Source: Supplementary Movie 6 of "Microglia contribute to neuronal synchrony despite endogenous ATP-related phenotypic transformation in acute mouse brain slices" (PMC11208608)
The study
The authors prepare acute brain slices containing hippocampus and cortex, follow microglia for hours after cutting, and image extracellular ATP with GRAB-ATP, a genetically encoded fluorescent sensor expressed in neurons.

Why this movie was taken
It tests a controlled second injury, made by hand with a sterile blade about 4 h after slice preparation. Greyscale shows ATP sensor fluorescence (brighter means more extracellular ATP), filmed with a camera at 4x. Left column: slice from a P74 (adult) mouse; right column: P20 (young) mouse. Top row: non-injured; bottom row: with the blade injury, imaging starting no more than 1-2 min after it. The figure legend suggests that top and bottom are the same slice before and after. The sensor came from a transgenic line or from viral injection; which one applies here is not stated. Scale bar 500 µm. The printed clock runs from 00:00 to 14:56, apparently min:s, so about 8 s per frame.

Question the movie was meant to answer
How does the extracellular ATP signal behave over time and space in slices with and without a fresh mechanical injury, at the two ages?

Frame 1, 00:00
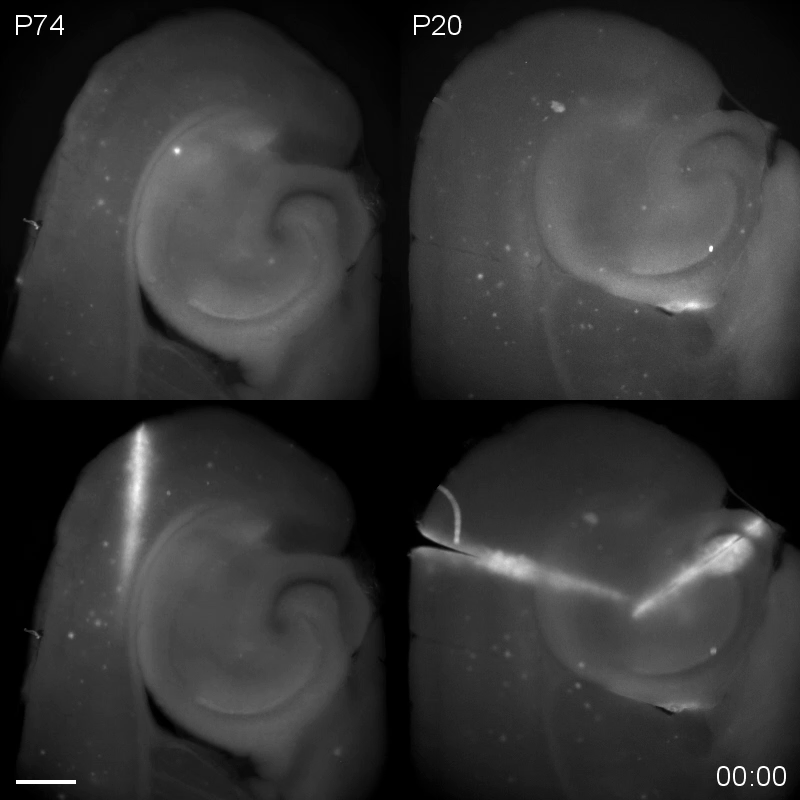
These slices keep cortex wrapped around hippocampus, with the layered CA fields and curled dentate gyrus still recognisable. Neurons display GRAB-ATP on their surface, so brightness reports ATP outside cells; the sensor is built on the P2Y1 receptor and responds to ADP as well [PMC10830686]. In living brain, cytosolic ATP is millimolar while extracellular ATP is kept far lower by intact membranes and by ectonucleotidases that break it down to ADP, AMP and adenosine. ATP and ADP also guide microglia through P2Y12 receptors. A blade cut tests how much nucleotide escapes, how far it travels and how quickly it is cleared.

The uninjured slices show mostly low, even signal, with a few compact bright sites, the strongest of them in the adult hippocampus. Their faint layering probably reflects sensor expression and tissue density as much as ATP, and the P20 slice has one bright patch at the hippocampal edge.

In the injured slices, ATP is already high along the cuts, in bands about 140-250 µm wide at half height, probably leaking from severed cells: one cortical cut at P74, and at P20 one from cortex into hippocampus and another through the dentate region. A rounded bright zone flanks the dentate cut. The thin arc in P20 cortex has a faint counterpart of the same shape in the uninjured panel, so it is probably a fibre or fold that catches light rather than ATP release. Brightness between panels may not be comparable if display scaling differs.

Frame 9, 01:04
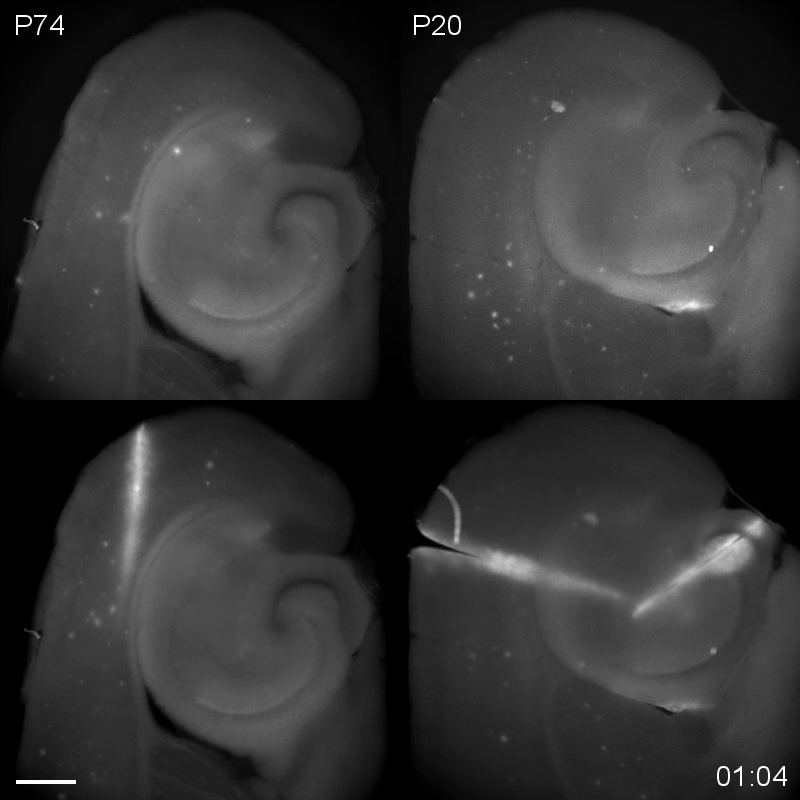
The wounded tissue keeps ATP close to the cuts while the signal starts to run down: the P74 wound has lost about a fifth of its excess over nearby tissue, and the P20 cuts roughly a tenth to a sixth. Released ATP should diffuse roughly 100 µm or more in a minute, yet neither age shows a broadening band or a wave entering intact cortex or hippocampus. Ectonucleotidases, along with washout into the bath, probably remove it at least as fast as severed cells leak it. Damaged-tissue fluorescence may add a constant part to what remains.

Both ages also produce small ATP flashes, tens of micrometres across, that come and go independently, with or without injury. In injured P74 cortex, for example, two neighbouring spots beside the wound strengthen while others fade. The uninjured P74 hippocampus takes part too: its bright site at 00:00 is already dimming. Astrocytes are a plausible source, but the neuronal sensor cannot identify the releasing cell.

The P20 arc stays put, as expected of a fibre or fold.

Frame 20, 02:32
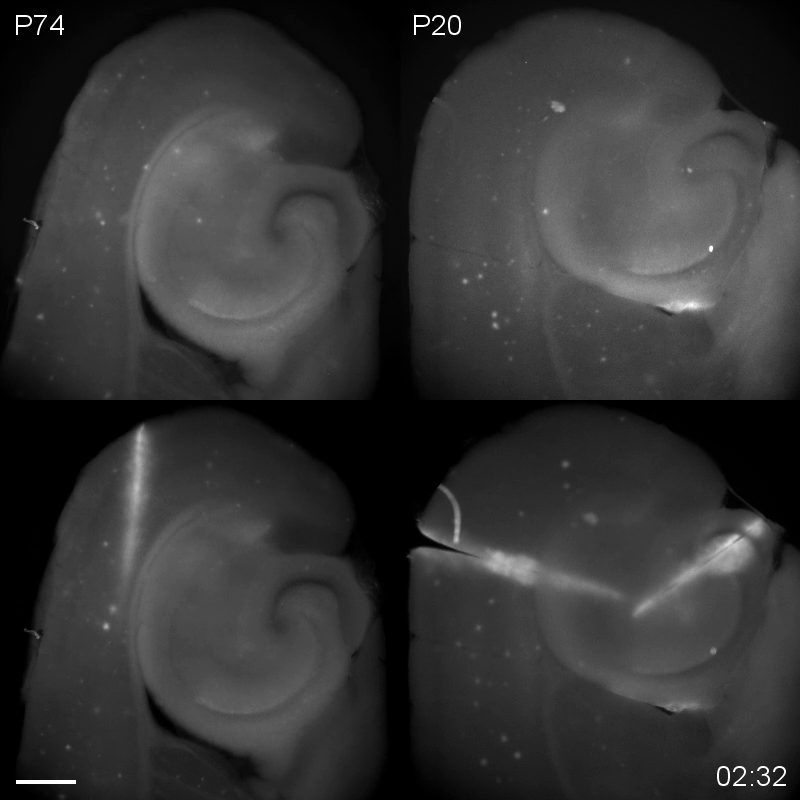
Wounds at both ages are now clearing ATP faster than cut cells supply it. The P74 signal loses another fifth of its excess and its soft margins draw in, while nearby hippocampus stays about as bright, so bleaching alone is unlikely. The P20 dentate cut dims by the same fraction, and its rounded neighbour and the cortical cut by about a tenth. Severed cells have probably begun to empty or reseal as ectonucleotidases and washout continue.

One stretch of the P20 wound does the opposite. Where the cut crosses from cortex into hippocampus, both margins brighten from about 01:20 and the edge moves out by roughly 10-20 µm, so ATP release has probably restarted or been recruited there. Discrete sites also flash within the cortical part of the cut, one at 01:52 and another from 02:08. The sensor there can still report a rise, which argues against full saturation, unless those flashes lie at another depth.

The small flashes turn over within this interval. In uninjured P20 cortex, one is bright at 02:00, absent 8 s before, then weakens and softens by 02:32. A quick rise with slower decay fits a brief local release followed by diffusion and breakdown, with sensor unbinding adding to the tail. In uninjured P74 hippocampus, the early bright site loses most of its signal. New flashes also appear in injured P20 cortex, on both sides of the wound and well away from it, so they probably do not depend on wound-derived ATP.

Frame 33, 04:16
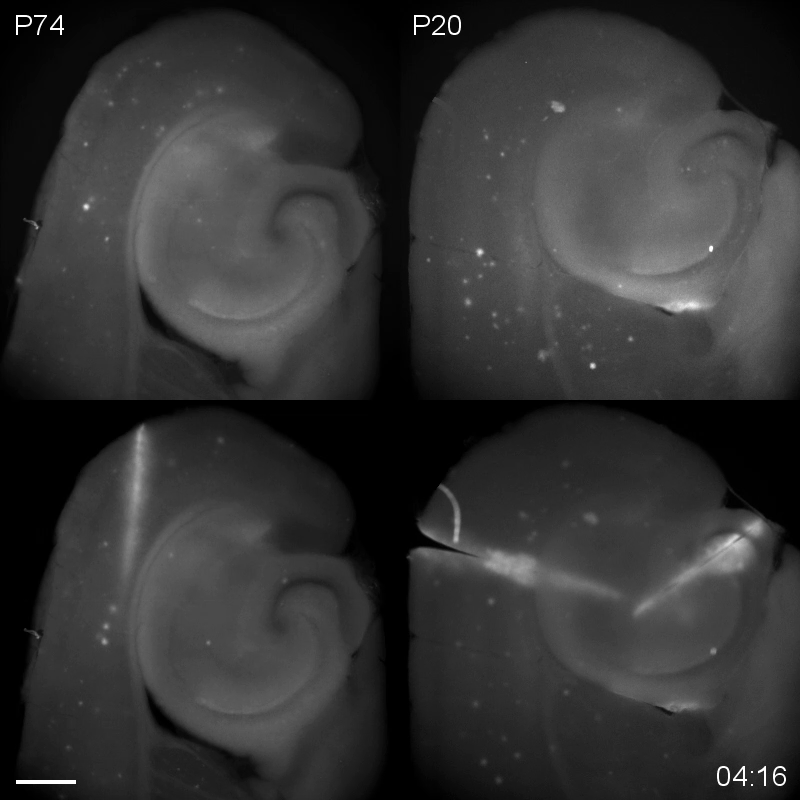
Small, local ATP release events become more visible while the wounds keep draining. Uninjured cortex shows more flashes at both ages. In P74 cortex one appears by 03:44, strengthens by 04:00 and is still bright at 04:16, so release at a site can probably outlast a brief puff. In P20 cortex flashes build up beside and below the hippocampus, including a bright one absent 16 s earlier. They crowd into the same region without forming an advancing front, so they could share a local trigger, perhaps through astrocytes, or simply be independent sites in an active region. Injury is clearly not required.

Both wounds still lose ATP, about 14% of the remaining excess at P74 and 16-19% along the P20 cortical and dentate cuts, so clearance continues at similar relative pace in the two slices. The exception persists at the P20 cortex-hippocampus border, where the widened margins hold their brightness as the core dims. Beside the P20 cortical cut a flash appears around 03:04 and weakens by 04:16, showing that the sensor in nearby tissue can still report both rise and clearance.

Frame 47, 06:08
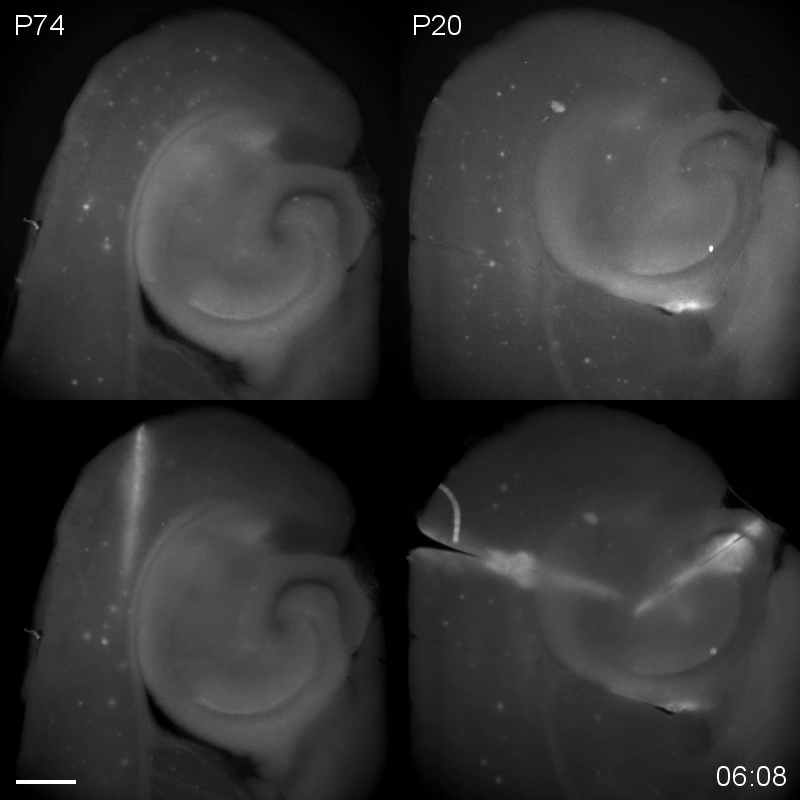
Uninjured cortex is switching between local ATP release sites. In P20 tissue, the bright flash below the hippocampus dims and softens markedly within 16 s, and the crowded sites nearby weaken over the next two minutes while new ones light up farther along the cortex. One site inside the hippocampus appears by 04:56 and still glows at 06:08. The strong P74 cortical site has weakened but also remains visible. With breakdown and diffusion acting throughout, these different lifetimes probably reflect how long each site keeps releasing ATP, either continuously or in repeated pulses. The scattered order again argues against a travelling wave.

After injury, the wound cores go on clearing, by a further 12% of the excess at P74 and 17-20% along the P20 cuts, but their flanks now brighten. At P74 a dim lobe grows on the outer side of the cut, about 100-150 µm from its axis. At P20 the bright stretch at the cortex-hippocampus border reaches farther into intact tissue, turning the band into an hourglass. The tissue itself has not shifted, so ATP probably is being released, slowly, by cells beside the first damage; local swelling is another possibility. Flashes still turn over: in P20 cortex, those beside the cut fade and another emerges farther away by 04:56, then weakens. Two compact P20 spots, one in the hippocampus and one in nearby cortex, persist before and after injury, so they are probably fixed fluorescence rather than release.

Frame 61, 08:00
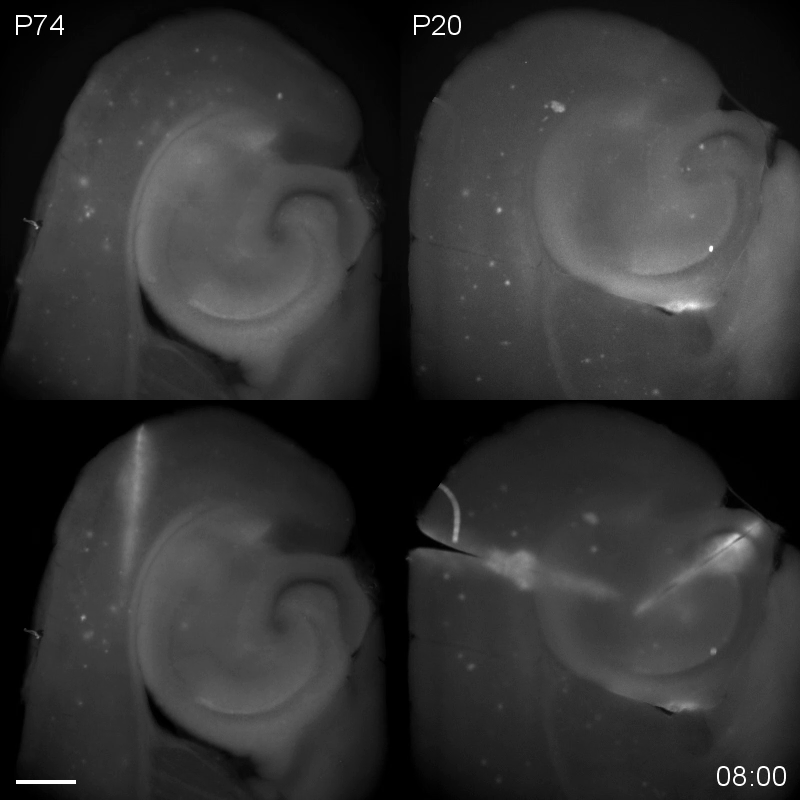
Individual cells or small cell groups keep releasing ATP in turn while the wounds slowly drain at the core and brighten at the flanks. In uninjured P20 cortex, a site beside the hippocampus, already lit at 06:08, peaks near 07:20 and still glows at 08:00; a second one nearby comes on at about 07:12. The long-lived hippocampal site has gone, while new small sites light up around the dentate gyrus, so release is not confined to cortex. In uninjured P74 cortex, the strong site gives way to a fainter cluster while a neighbour brightens.

Injured hippocampus also retains this activity: at P20 a new site near the inner part of the cortical cut is clear by 07:04 and persists to 08:00, so the sensor there still has room to respond. Below the P74 wound, older sites fade as a nearby one brightens.

The P20 cortical cut loses another sixth of its excess, the P74 core less. Meanwhile the lobe on the outer flank of the P74 wound keeps brightening, and the P20 border stretch creeps outward again, now about 60 µm beyond its starting edge. A rise away from the axis while the core falls is hard to explain by simple fading, so nearby cells are probably adding ATP late.

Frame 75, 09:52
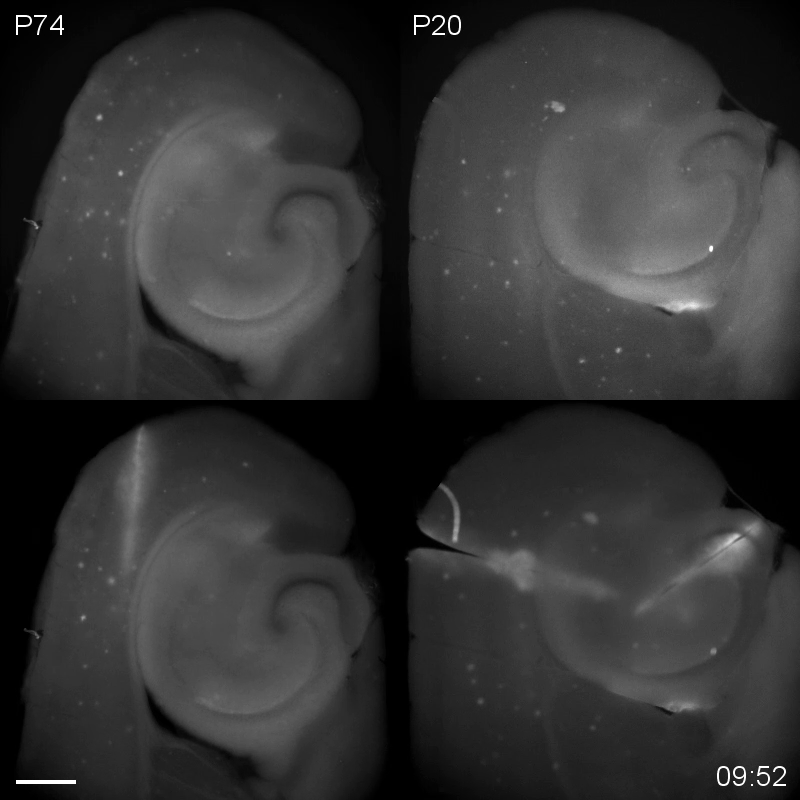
Cortex and hippocampus keep releasing ATP from scattered local sites, and the new observation is how widely those sites differ in lifetime within one region. In uninjured P20 cortex below the hippocampus, one site switches on by 08:16 and still glows at 09:52, whereas another at the hippocampal border is bright at 09:12 and largely gone by 09:36. Because nearby tissue should clear ATP similarly, sustained or repeated release probably keeps the long-lived site bright. The small dentate sites fade. Uninjured P74 hippocampus flashes again, as it did in the first minutes.

After injury, the P20 site near the inner cortical cut decays gradually, supporting release followed by clearance rather than fixed fluorescence. Near the deep end of the P74 cut one site brightens, while another appears in cortex well away from it. The lobe on the outer flank of the P74 wound reaches its maximum at about 09:00 and then holds, roughly six minutes after it began to rise, while the core keeps fading. The P20 cuts also lose ATP, but the border stretch still edges outward. Both changes stay within about 200 µm of the cuts, so this is slow local spread rather than a wave crossing the slice.

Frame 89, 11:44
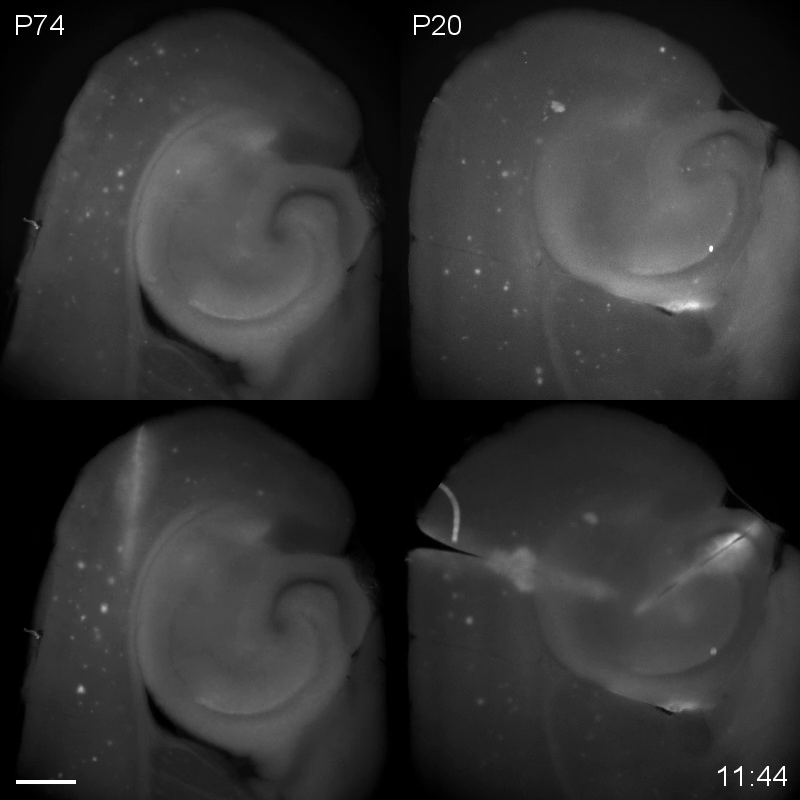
The cells releasing ATP next to the adult wound now give the clearest single event so far. In injured P74 cortex, just beyond the deep end of the cut, a site lights up as a small point at 10:32, broadens to about 50 µm within 16 s, stays bright past 11:04, then dims and softens by 11:44. That sequence fits ATP escaping from one cell or a small group and diffusing a few tens of micrometres before ectonucleotidases remove it; the plateau suggests release lasted tens of seconds. A second site farther along the cortex appears by 11:04 and still glows at 11:44. Tissue between the two shows no travelling front, so they probably released independently.

Uninjured tissue keeps changing sites too. At P20, the long-lived cortical site below the hippocampus has finally faded, while others come on, including one in distant cortex, which argues against fixed fluorescence there. At P74, the hippocampal flash is gone and another has appeared elsewhere in the hippocampus.

The wound cores fade a little more at both ages. The P74 flank lobe has begun to decline, whereas at the P20 cortex-hippocampus border ATP spreads farther on both sides of the cut, so the late release there is still under way.

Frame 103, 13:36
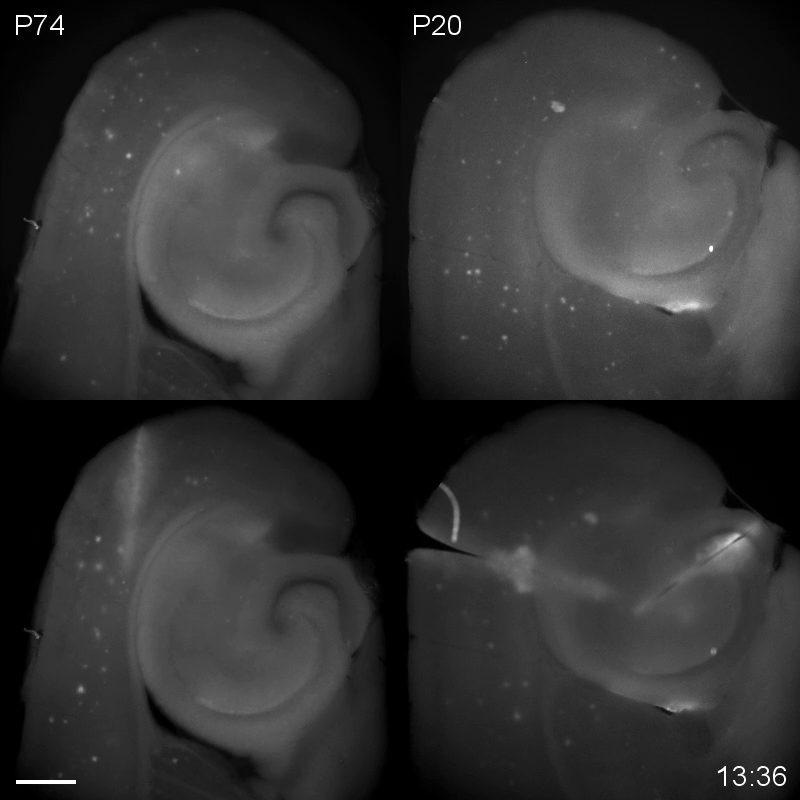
A loose group of ATP release sites forms in uninjured P20 cortex just below the hippocampus. Two of its members are already lit at 11:44, and more switch on around 12:24, two of them next to each other. By 13:36 the smaller sites have faded, while that adjacent pair is still bright. The sites keep separate positions with no front sweeping between them, so this is not one spreading ATP cloud. A shared local trigger, perhaps through astrocytes, is possible, but with so many active sites in this cortex, chance clustering explains it as well. Farther out in the same cortex, a row of three sites is still lit too, again pointing to differences in release duration.

In uninjured P74 tissue, the hippocampal site strengthens and is still glowing at 13:36, while cortical release shifts to new spots.

In injured P74 cortex, the large event beyond the cut has cleared completely, and smaller sites appear nearer the wound. The second, more distant site dims but outlasts it. Injured P20 cortex loses one of its brighter sites. Both wound cores dim by about a tenth of their remaining excess, and the P74 flank lobe declines with them. The P20 border lobes still advance slowly into the adjoining tissue while the middle of the band fades.

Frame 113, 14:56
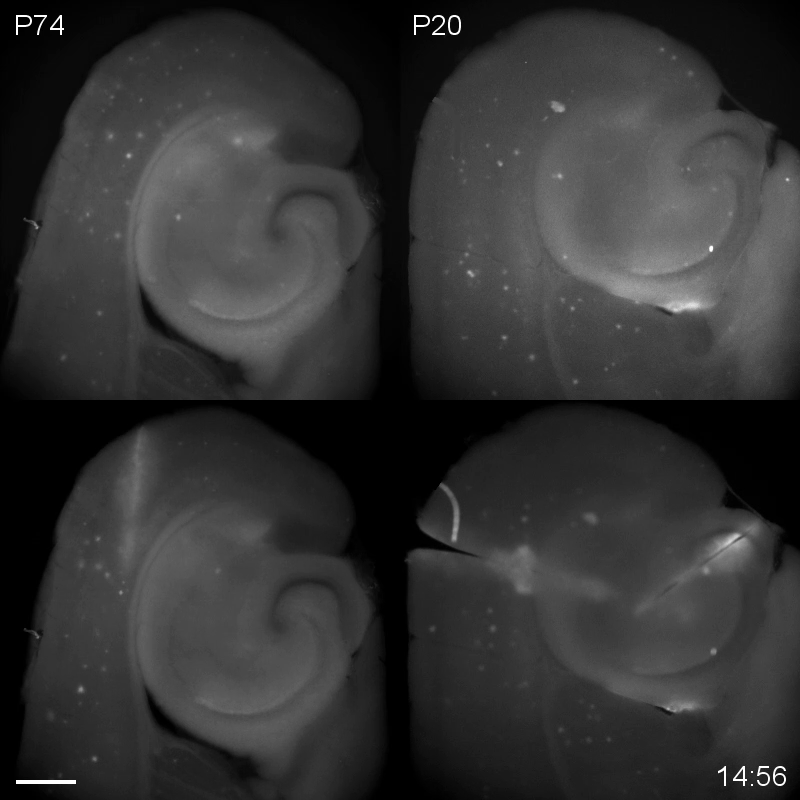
ATP release continues across cortex and now also at several hippocampal sites, including in the injured adult slice. There, a site inside the hippocampus, well away from the cut, lights up by 14:08, peaks near 14:24 and still glows weakly at 14:56, so wounding cortex has not silenced release in the adult hippocampus. In uninjured P74 hippocampus the earlier site has cleared while two others have appeared. In uninjured P20, one on the outer hippocampal rim brightens by 14:32 and persists, and the cortical row of three has weakened. Their separate positions and timing favour local triggers over one travelling signal.

In injured P20 cortex, new sites appear on both sides of the cut as others fade. In the last frame a compact site lights up right beside the dentate cut, so cells there can still release ATP and the sensor can still report it.

Over 15 minutes, ATP at both wounds runs down to about 30% of its initial excess, with half lost in roughly 5 min at P74 and 5-8 min along the P20 cuts; the rounded zone beside the dentate cut keeps nearly half. The P20 border stretch ends about 100 µm wider on one side than it began, a slow local spread rather than a wave. Scattered release continues with or without injury, but one slice per age cannot establish an age effect.

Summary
Intact cells hold millimolar ATP behind their membranes, and ectonucleotidases, diffusion and washout keep extracellular ATP low. Blade cuts break that barrier. At 00:00, GRAB-ATP, which also responds to ADP [PMC10830686], reports high signal in bands about 140-250 µm wide at half height. Both wounds then fade continuously. Half the excess is gone after about 5 min at P74 and 5-8 min along the P20 cuts, and about 30% remains at 14:56; the rounded zone beside the P20 dentate cut keeps nearly half. So supply from severed cells falls below clearance at both ages. Uninjured slices change only slightly in mean brightness, so bleaching is at most a minor part. No wave crosses either slice, but the flanks brighten late. At P74 a lobe on the outer side of the cut rises from about 03:12 to 09:00, then declines. At P20 the stretch at the cortex-hippocampus border brightens from about 01:20 and creeps outward by about 100 µm over the movie on one side, less on the other. The P20 arc is faintly visible before injury and is probably a fibre or fold. Meanwhile, cells in all four panels produce local ATP flashes, typically 30-50 µm across, mainly in cortex and sometimes in hippocampus.

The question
Largely answered for these slices. A fresh cut raises ATP along its track within 1-2 min, and the signal then declines over minutes while staying within about 200 µm of the wound, at both ages (00:00, 02:32, 08:00, 14:56). Without a cut there is no such band, only local flashes, which also continue after injury (11:44, 14:56). Neither wound launches a wave across the slice during imaging, but one in the first minute or two would have been missed. Flashes inside the P20 cortical cut by 02:08 argue against full sensor saturation there; remnants may be continued leakage or damaged-tissue fluorescence. One slice per age, different cuts and possibly different display scaling prevent an age comparison or calibrated ATP values.

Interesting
1. Uninjured tissue releases ATP in scattered flashes, so release does not require a fresh wound. They could be astrocyte signalling or lingering stress from slicing; another movie of this study shows similar flashes in uninjured slices up to 5 h after cutting. In other work, localized ATP events in mouse cortex increase after an inflammatory stimulus, by an unknown mechanism [PMC10830686]. I am sure the flashes occur, but not of their source. Test with a binding-dead sensor, apyrase, and astrocyte calcium imaging alongside GRAB-ATP.

2. Release sites differ in duration, from under a minute to several minutes, probably through sustained or repeated release. Neighbours sometimes light up together, as in uninjured P20 cortex around 12:24, but close neighbours do not start together more often than chance predicts, so coupling is unsupported here. Test with faster imaging and blockers of connexins or pannexins. P2Y1 antagonists would not work as a test, because they block this P2Y1-based sensor itself [PMC10830686].

3. Wound signal fades unevenly and its flanks rise late, at the P20 cortex-hippocampus border and the outer side of the P74 cut. Cells beside the first damage may fail or be recruited over minutes, or damaged tissue may swell. The rise is clear and is not slice drift; its cause is unknown. Test with standardised cuts, a membrane-impermeant dye, an ectonucleotidase inhibitor and the binding-dead sensor.

